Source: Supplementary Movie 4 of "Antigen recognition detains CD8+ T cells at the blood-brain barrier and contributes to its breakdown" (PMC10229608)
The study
The authors grow primary mouse brain microvascular endothelial cells (pMBMECs) as a monolayer model of the blood-brain barrier, and test whether these cells can present antigen on MHC class I to CD8+ T cells and how that affects the T cells and the barrier.

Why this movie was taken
It follows activated T cells on antigen-carrying endothelium over a longer period than the 30-min recordings. Wild-type C57BL/6J pMBMECs were stimulated with TNF-α/IFN-γ and pulsed with SIINFEKL, the ovalbumin peptide recognised by the OT-I T cell receptor. In vitro activated OT-I cells were superfused over them in a flow chamber. The protocol uses low shear (0.1 dyn/cm²) for 5 min, then physiological shear (1.5 dyn/cm²). Single panel, grey phase contrast, no fluorescent marker. One image every 10 s; printed clock (min:s) 00:00 to 56:10. A yellow arrow is said to mark flow direction. Scale bar 50 µm in the first frame; the last frame has none, and whether magnification changes is uncertain.

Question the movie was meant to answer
How do activated OT-I cells and a peptide-pulsed endothelial monolayer behave together under flow over about an hour?

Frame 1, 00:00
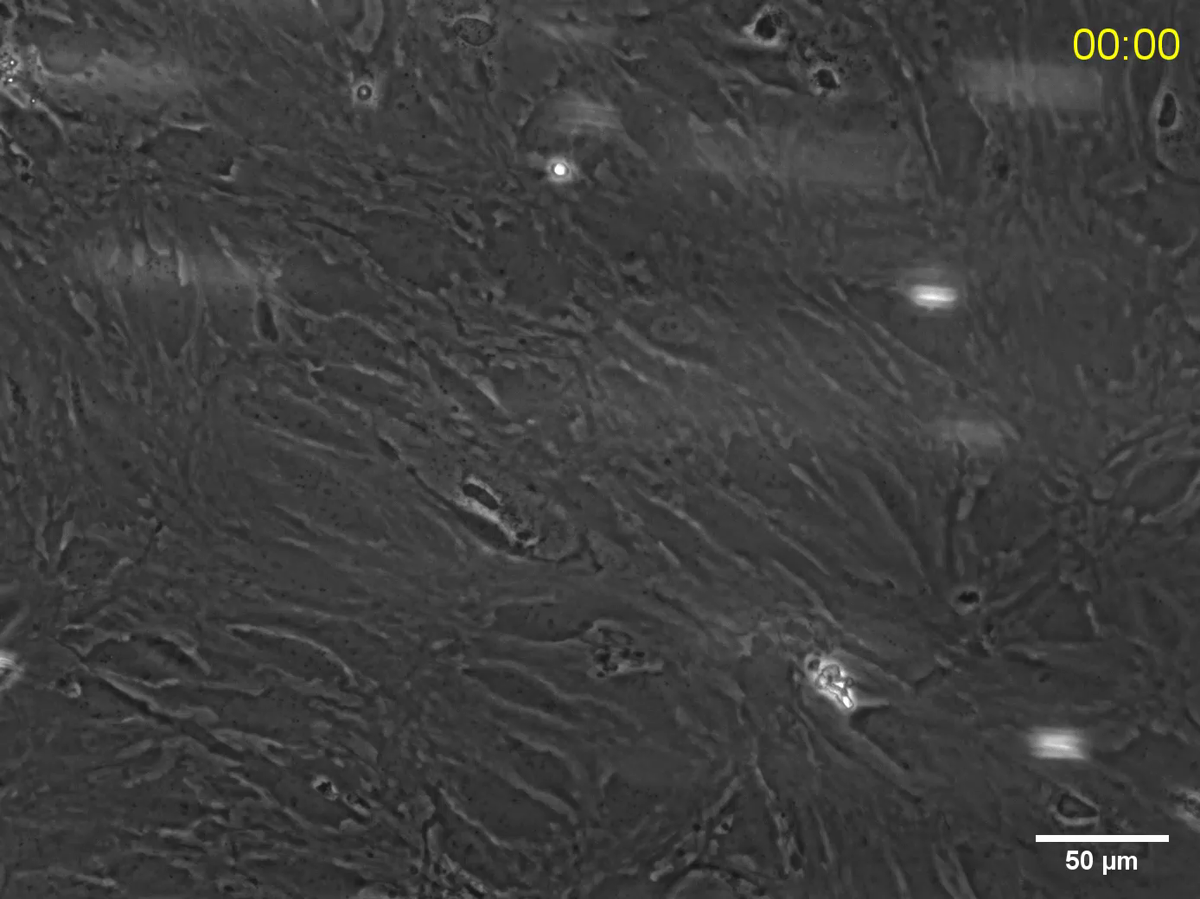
Brain microvascular endothelial cells here form the barrier that a circulating T cell must engage before it can enter the brain. They lie as a thin, spindle-shaped, largely confluent sheet, with ridged cell borders and an occasional oval nucleus with nucleoli visible in phase contrast. In such cells, TNF-α/IFN-γ is known to raise the adhesion molecules ICAM-1 and VCAM-1 as well as MHC class I, which here should display the SIINFEKL peptide. Activated CD8+ cells normally are captured from flow, arrest through integrins, polarise and crawl, and some then cross the endothelium. OT-I receptors that recognise the peptide add a second signal, which could hold the T cells in place, trigger killing of the presenting cell, or both; the movie tests how this plays out under shear.

At the start, the encounter has barely begun. Most presumed OT-I cells are still carried in the stream, smeared along a common axis during the exposure; the longer, fainter smears are probably cells faster and higher above the sheet. One small, round, sharp cell appears to be at or near the endothelial surface, though one frame cannot prove arrest. No spread or crawling T cell is evident. The endothelium looks intact apart from a few vacuolated or refractile, probably stressed or dying cells, which predate any T-cell attack seen here.

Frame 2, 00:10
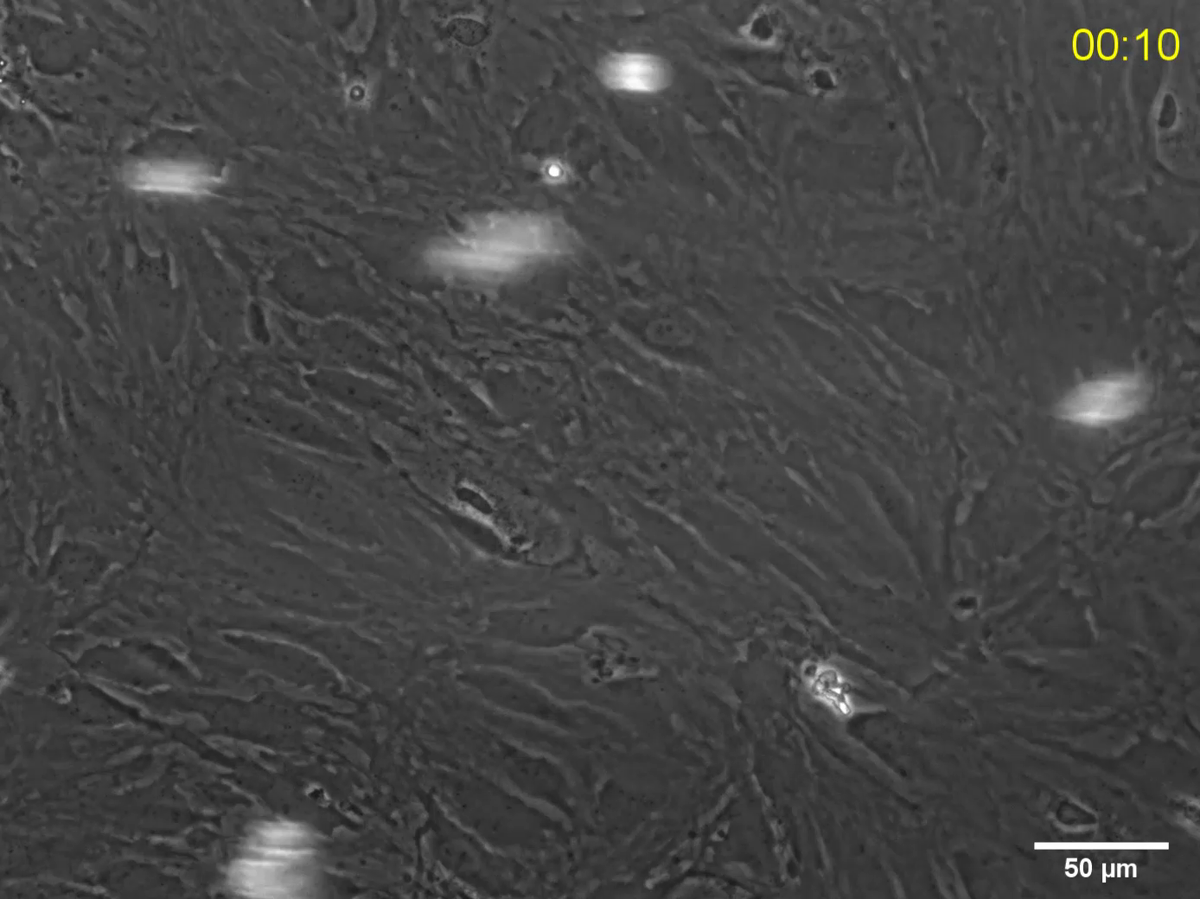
The T cells are still being delivered rather than captured. Each cell smeared by flow at the start has left its place, and different ones now pass over the sheet, so no cell from that first group has visibly arrested. At the low loading shear, a cell just above the endothelium should travel tens of micrometres per second, enough to cross much or all of this view between images. Several passing bodies are broader than a single T cell and internally striped. They are probably small clumps of activated cells, though defocus also widens them.

The small round cell keeps its position against the endothelial landmarks once a slight shift of the whole field is allowed for, so it is attached for at least these 10 s. It has not spread or polarised; it could be an early-arrested T cell, or a dead cell or debris already stuck there. The endothelial borders and the few stressed cells are unchanged, with no sign of T-cell damage yet.

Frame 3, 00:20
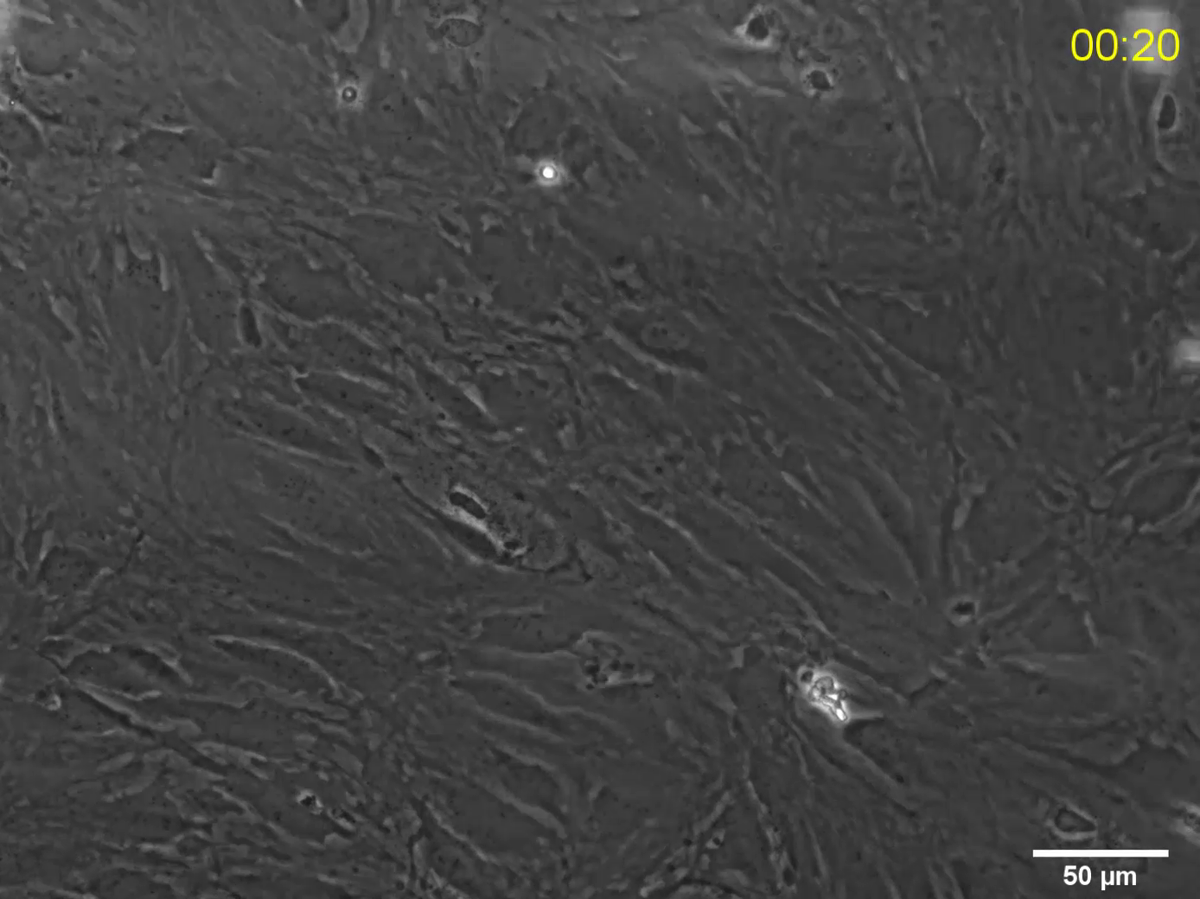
None of the T cells passing at 00:10 have been captured. All five smeared bodies are gone from the field, and the endothelium beneath their former positions carries no new attached cell. Only a few blurred bodies lie at the field's margins, probably the next cells in the stream. Delivery is therefore patchy, as expected of a dilute, partly clumped suspension, and contacts that hold against even this low shear remain rare. Inflamed endothelium normally captures T cells when selectin and α4-integrin/VCAM-1 bonds form, but a cell has to come within reach of the surface, and many here may be passing too high.

The small round cell keeps its place among the endothelial borders for a second interval, strengthening the case for firm attachment. It remains unspread, so there is still no evidence that it is a responding T cell rather than a dead one. The endothelial sheet and its few stressed cells are unchanged, with no visible gaps or new damage.

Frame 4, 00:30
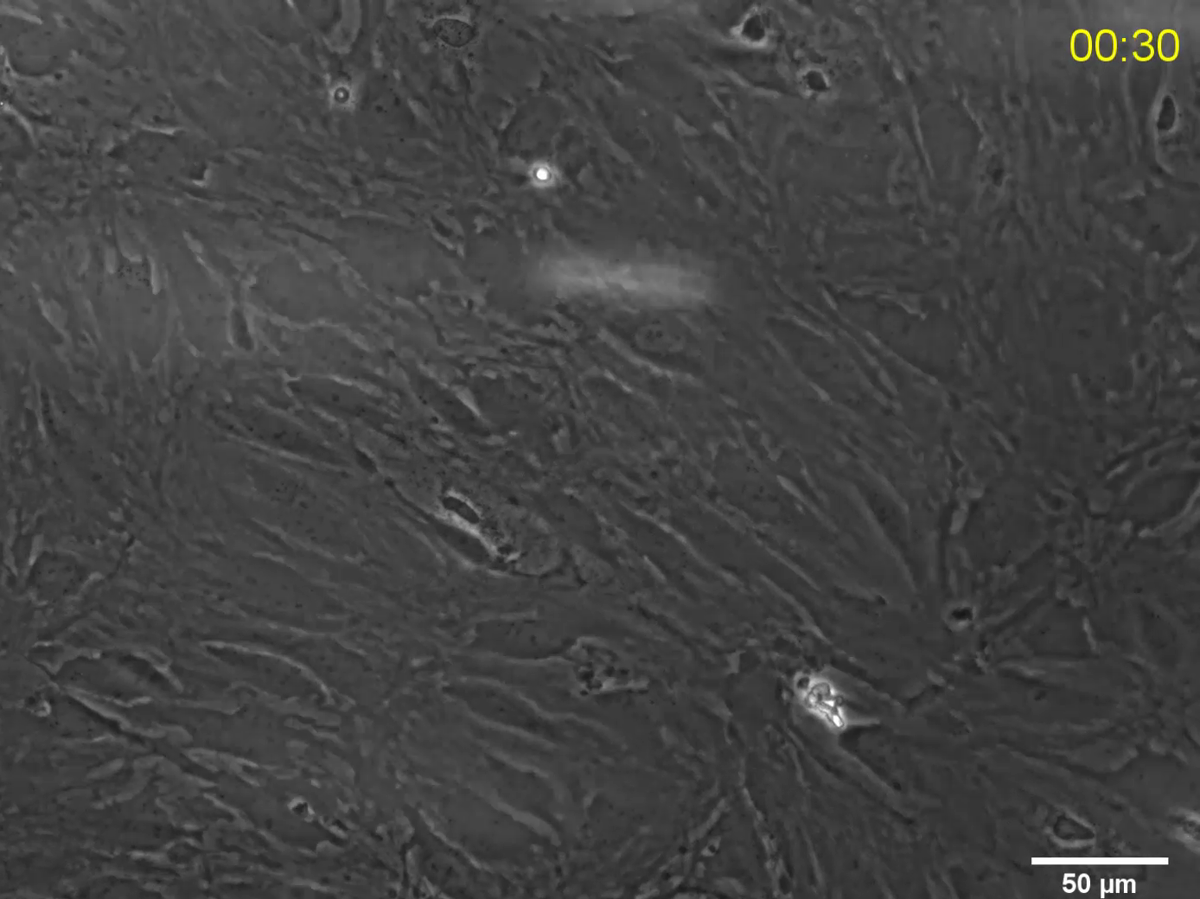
The T cells are still passing over the endothelium without being captured. The blurred bodies at the upper and right margins at 00:20 have moved on without leaving an attached cell in view. One new body now crosses the upper middle of the field, drawn out to roughly 65 µm along the flow axis and out of focus. It was therefore travelling freely during the exposure, probably well above the sheet, where adhesion molecules cannot reach it. A tethered or rolling cell would lie in the endothelial focal plane and smear much less. Fainter hazes near the upper and left edges are probably cells higher still.

The small round cell holds its place among the endothelial borders for a third interval, since it moves only with the whole field. It remains round, without the flattening or leading edge expected of an activated T cell that has engaged its integrins, so a dead or inert cell remains plausible. The endothelial borders and the stressed, vacuolated cells are unchanged.

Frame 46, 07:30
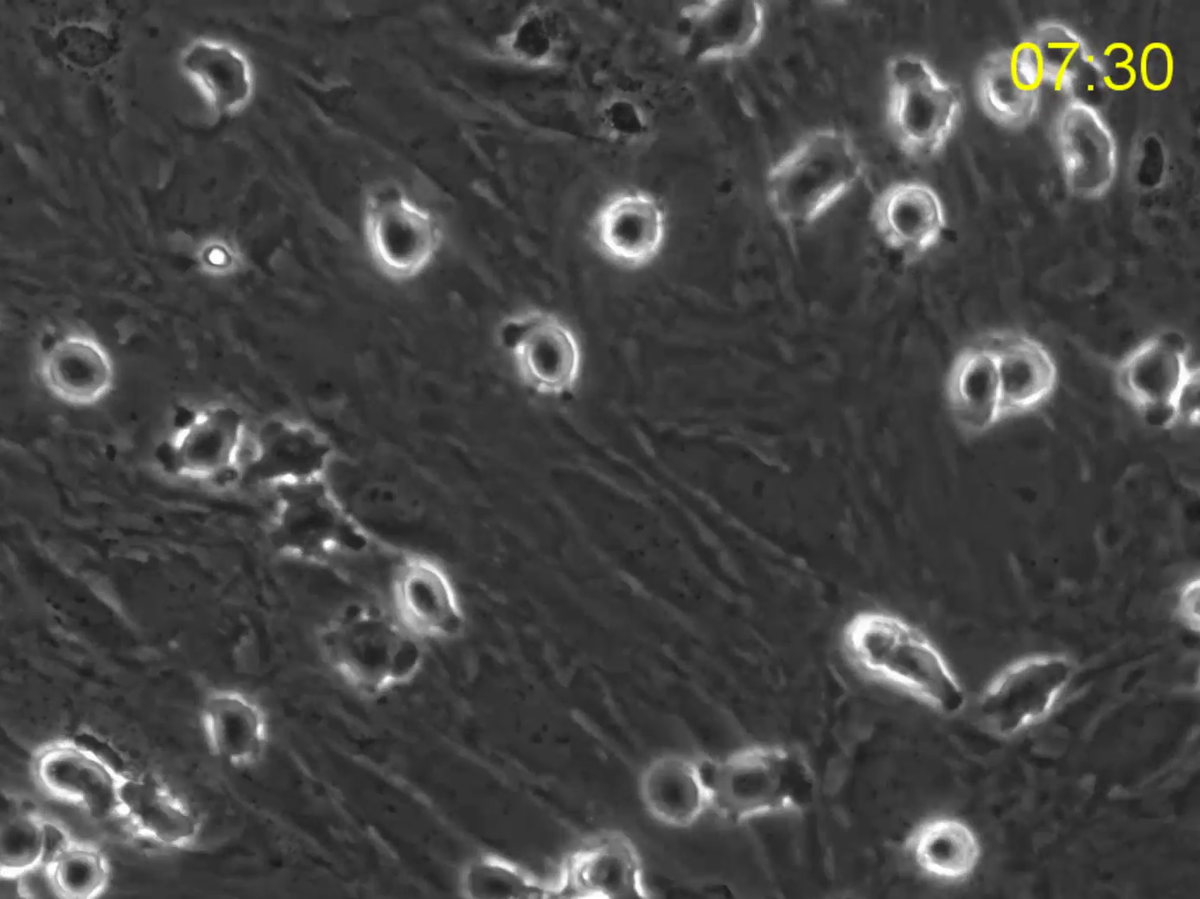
The endothelium has now captured many OT-I cells. The first lasting attachment came at 00:40, beside the refractile, stressed cell; attached cells had accumulated among the streaming ones by 01:40, and more were still settling at 04:50. The empty first half-minute therefore reflected the thin leading edge of the cell supply. Streaming cells are gone by 05:00, when the protocol raises the shear, and a few bright, barely attached cells go with them. Most tracked T cells keep their places beside neighbours and endothelial landmarks, so their bonds resist faster flow. That firm arrest probably combines LFA-1/VLA-4 binding with peptide-MHC recognition, which this movie alone cannot separate.

The T cells are also changing shape. Compact, bright cells became flatter, and some are now dark with ruffled edges or dark lobes, the first by 02:40. These are probably spreading and probing cells, perhaps with parts beneath the endothelium, though full crossing is unproven; the roughly 1.5-fold gradual magnification explains most of the apparent enlargement. The original small round cell remains unspread, favouring a dead cell or debris. No endothelial gap is evident.

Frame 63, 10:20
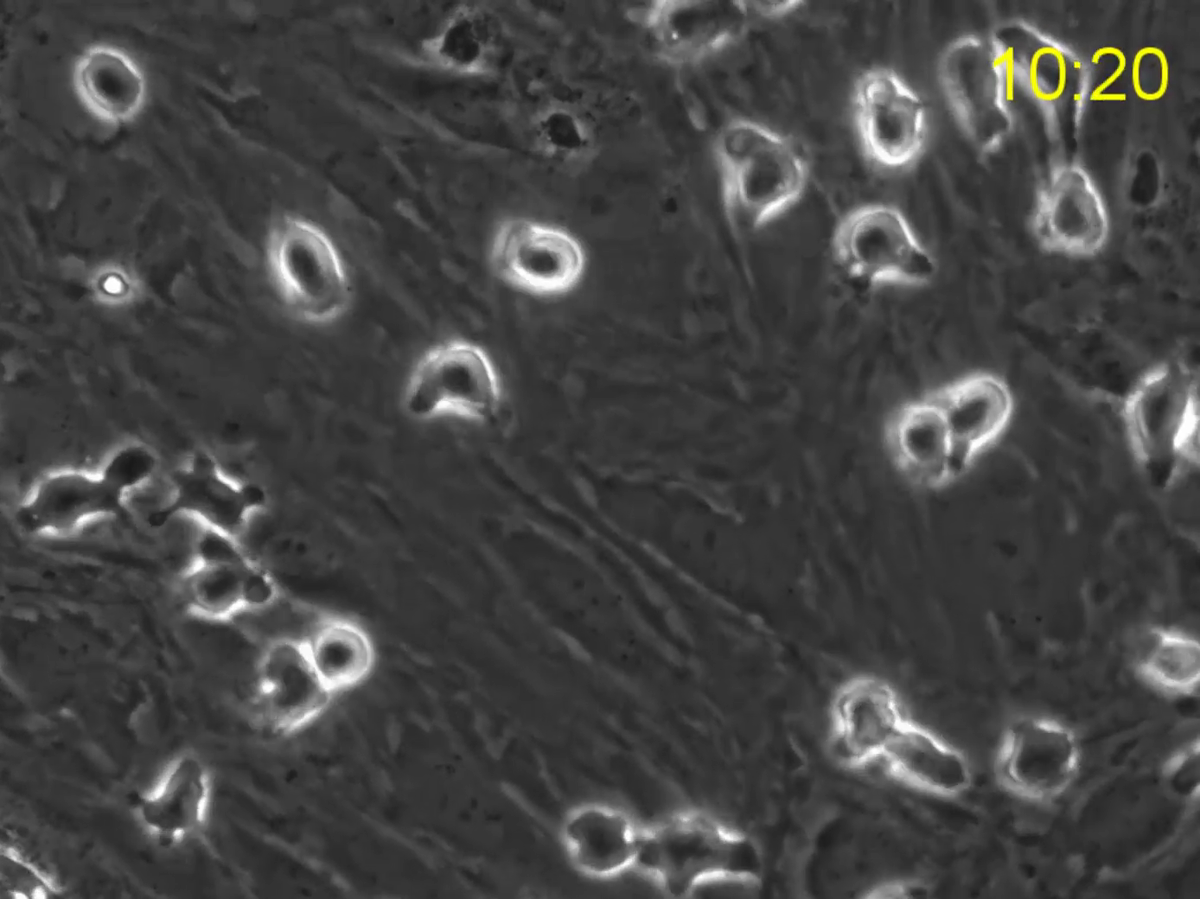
The OT-I cells now hold their sites and probe the endothelium beneath them instead of travelling across it. Measured against endothelial landmarks, several stay almost fixed and the others shift by less than about one cell diameter in nearly three minutes, allowing for the continuing zoom. None in view visibly detaches under flow.

Their outlines keep changing. The central cell swings its dark lobe to a new side and becomes crescent-shaped; a round neighbour bends into a bean, then becomes oval again; cells in the left cluster extend dark knobs and turn star-shaped. Protrusions that form and reorient without net travel suggest active actin but no lasting front-rear polarity. Peptide-MHC recognition probably contributes as a stop signal, but strong integrin adhesion or probing for an exit site could look the same. The dark lobes may be thin or partly beneath the endothelium; no complete crossing is visible. The endothelial nucleus beside the cluster keeps its nucleoli and the surrounding sheet its ridges, so killing is not yet evident.

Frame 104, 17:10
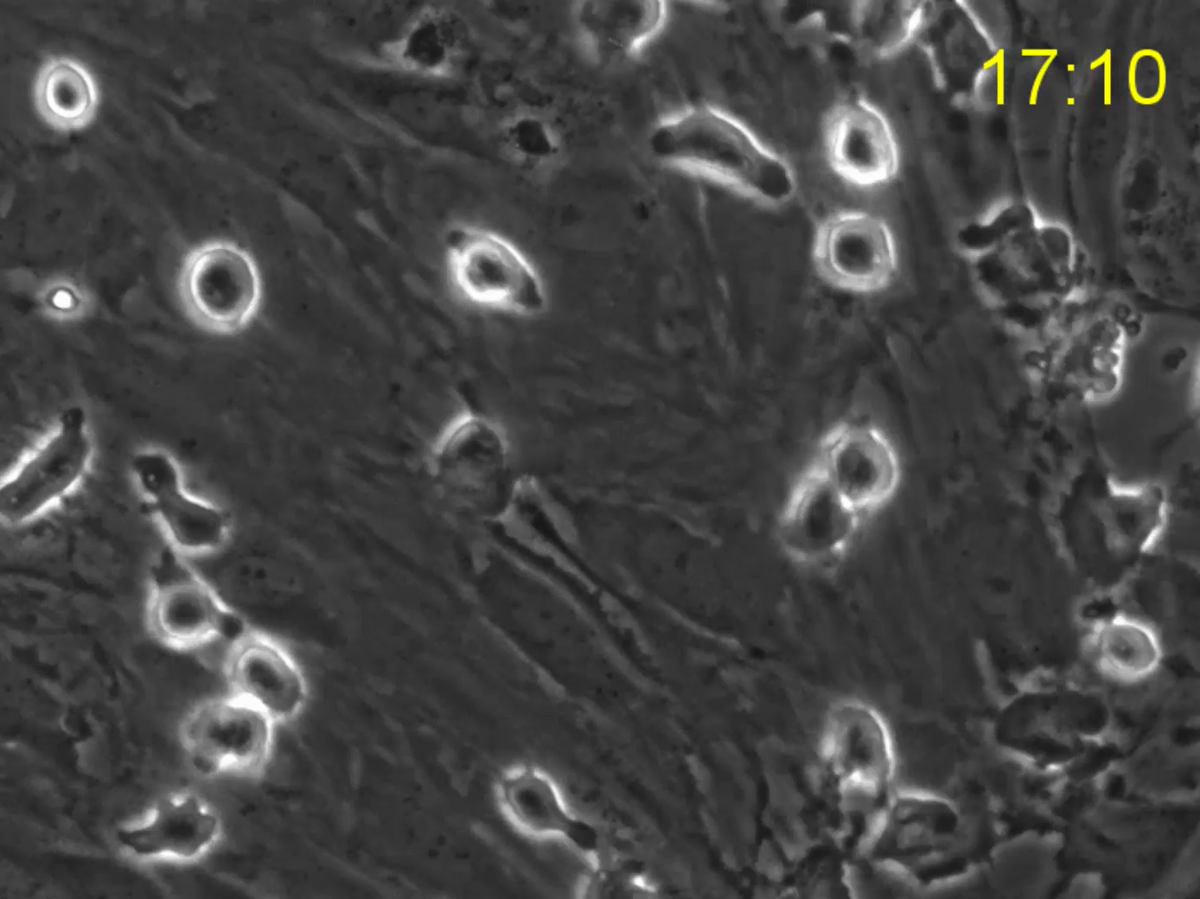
The barrier is now breaking down locally, and some of the attached OT-I cells are sinking into or under the damaged sheet. Between two T cells on the right, an endothelial patch darkens and becomes granular from about 11:50; a smooth, probably bare gap opens at its edge, against one of those T cells, at about 13:00, and by 16:00 its remnant carries rounded blebs. Its closeness to T cells and its speed fit perforin/granzyme killing of peptide-presenting endothelium, with shear perhaps peeling weakened cells, but prior stress is possible without a no-peptide control.

At lower right, a T cell loses its bright halo between 14:30 and 15:40 while the sheet around it turns ragged. Only a small bright cap is left, and by 16:40 a broad, dark, flat body lies in its place. A bright part shrinking as a dark part spreads is how a cell slipping beneath endothelium looks in phase contrast, although spreading within a collapsing sheet could look the same. The T cell just above the injured patch dims similarly from about 14:50. The central T cell loses its halo from 13:40, beside an endothelial border that had begun to splay by 11:50, so it too may be partly beneath the sheet.

Elsewhere, T cells sit on largely intact endothelium, so contact does not bring immediate death.

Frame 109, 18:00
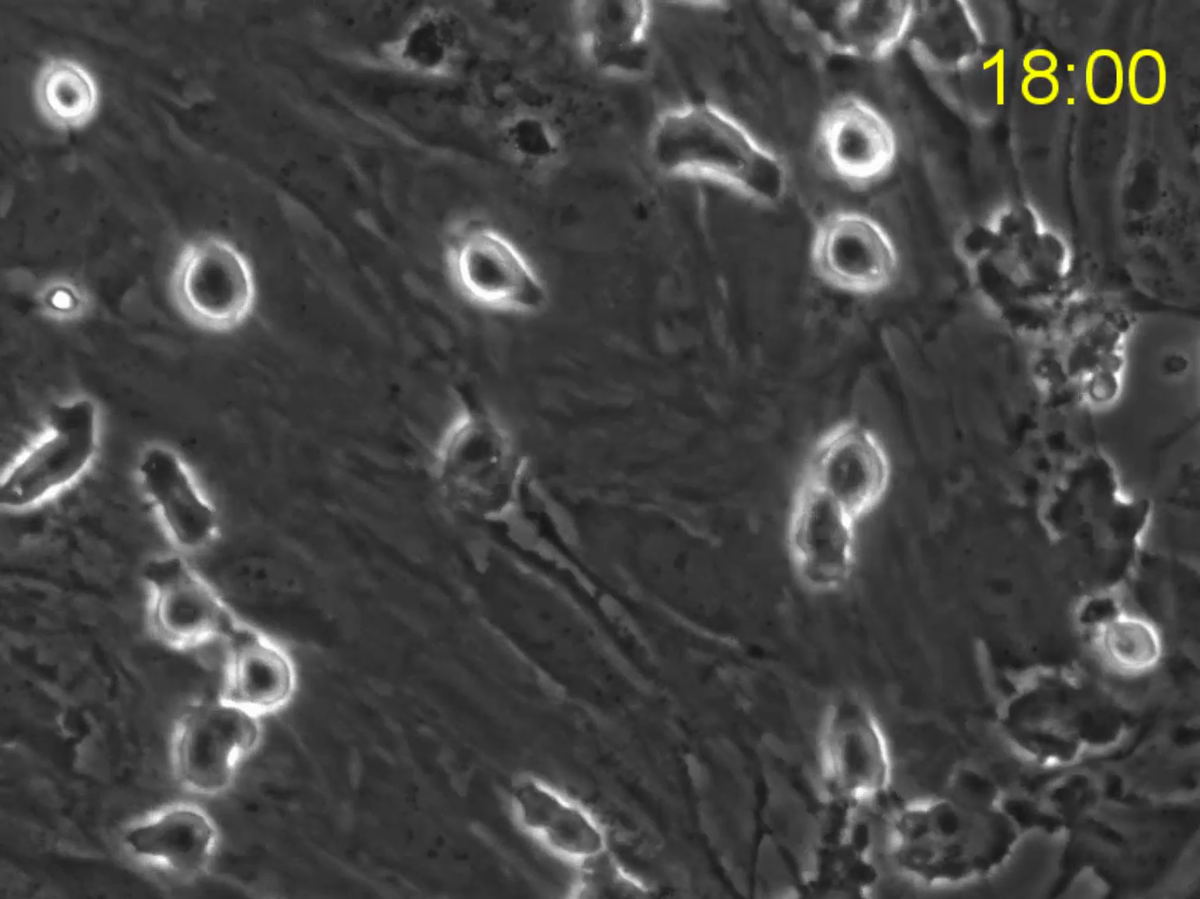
The T cells keep working in place while the already injured endothelium on the right continues to fragment. The blebbed remnant beside the gap shrinks, leaving one rounded vesicle at its edge, and the strip just below it breaks into dark granules and ragged threads. This gradual shrinkage and fragmentation suggest that dying cells are being dismantled after an earlier injury, probably by cytotoxic attack, with flow perhaps clearing loosened pieces. No fresh gap opens in the broad central sheet, so damage remains local.

Most T cells hold their sites but rapidly remodel. The lower member of the right-hand pair pushes out short lobes by 17:40, then elongates; the lower-middle cell turns its narrow-necked knob into a broader, flatter body. Beside the remnant, another cell becomes a rosette of dark lobes, probably spreading over or beneath damaged endothelium. The central cell stays flat and dim beside its splayed border, consistent with partial crossing but not proving completion.

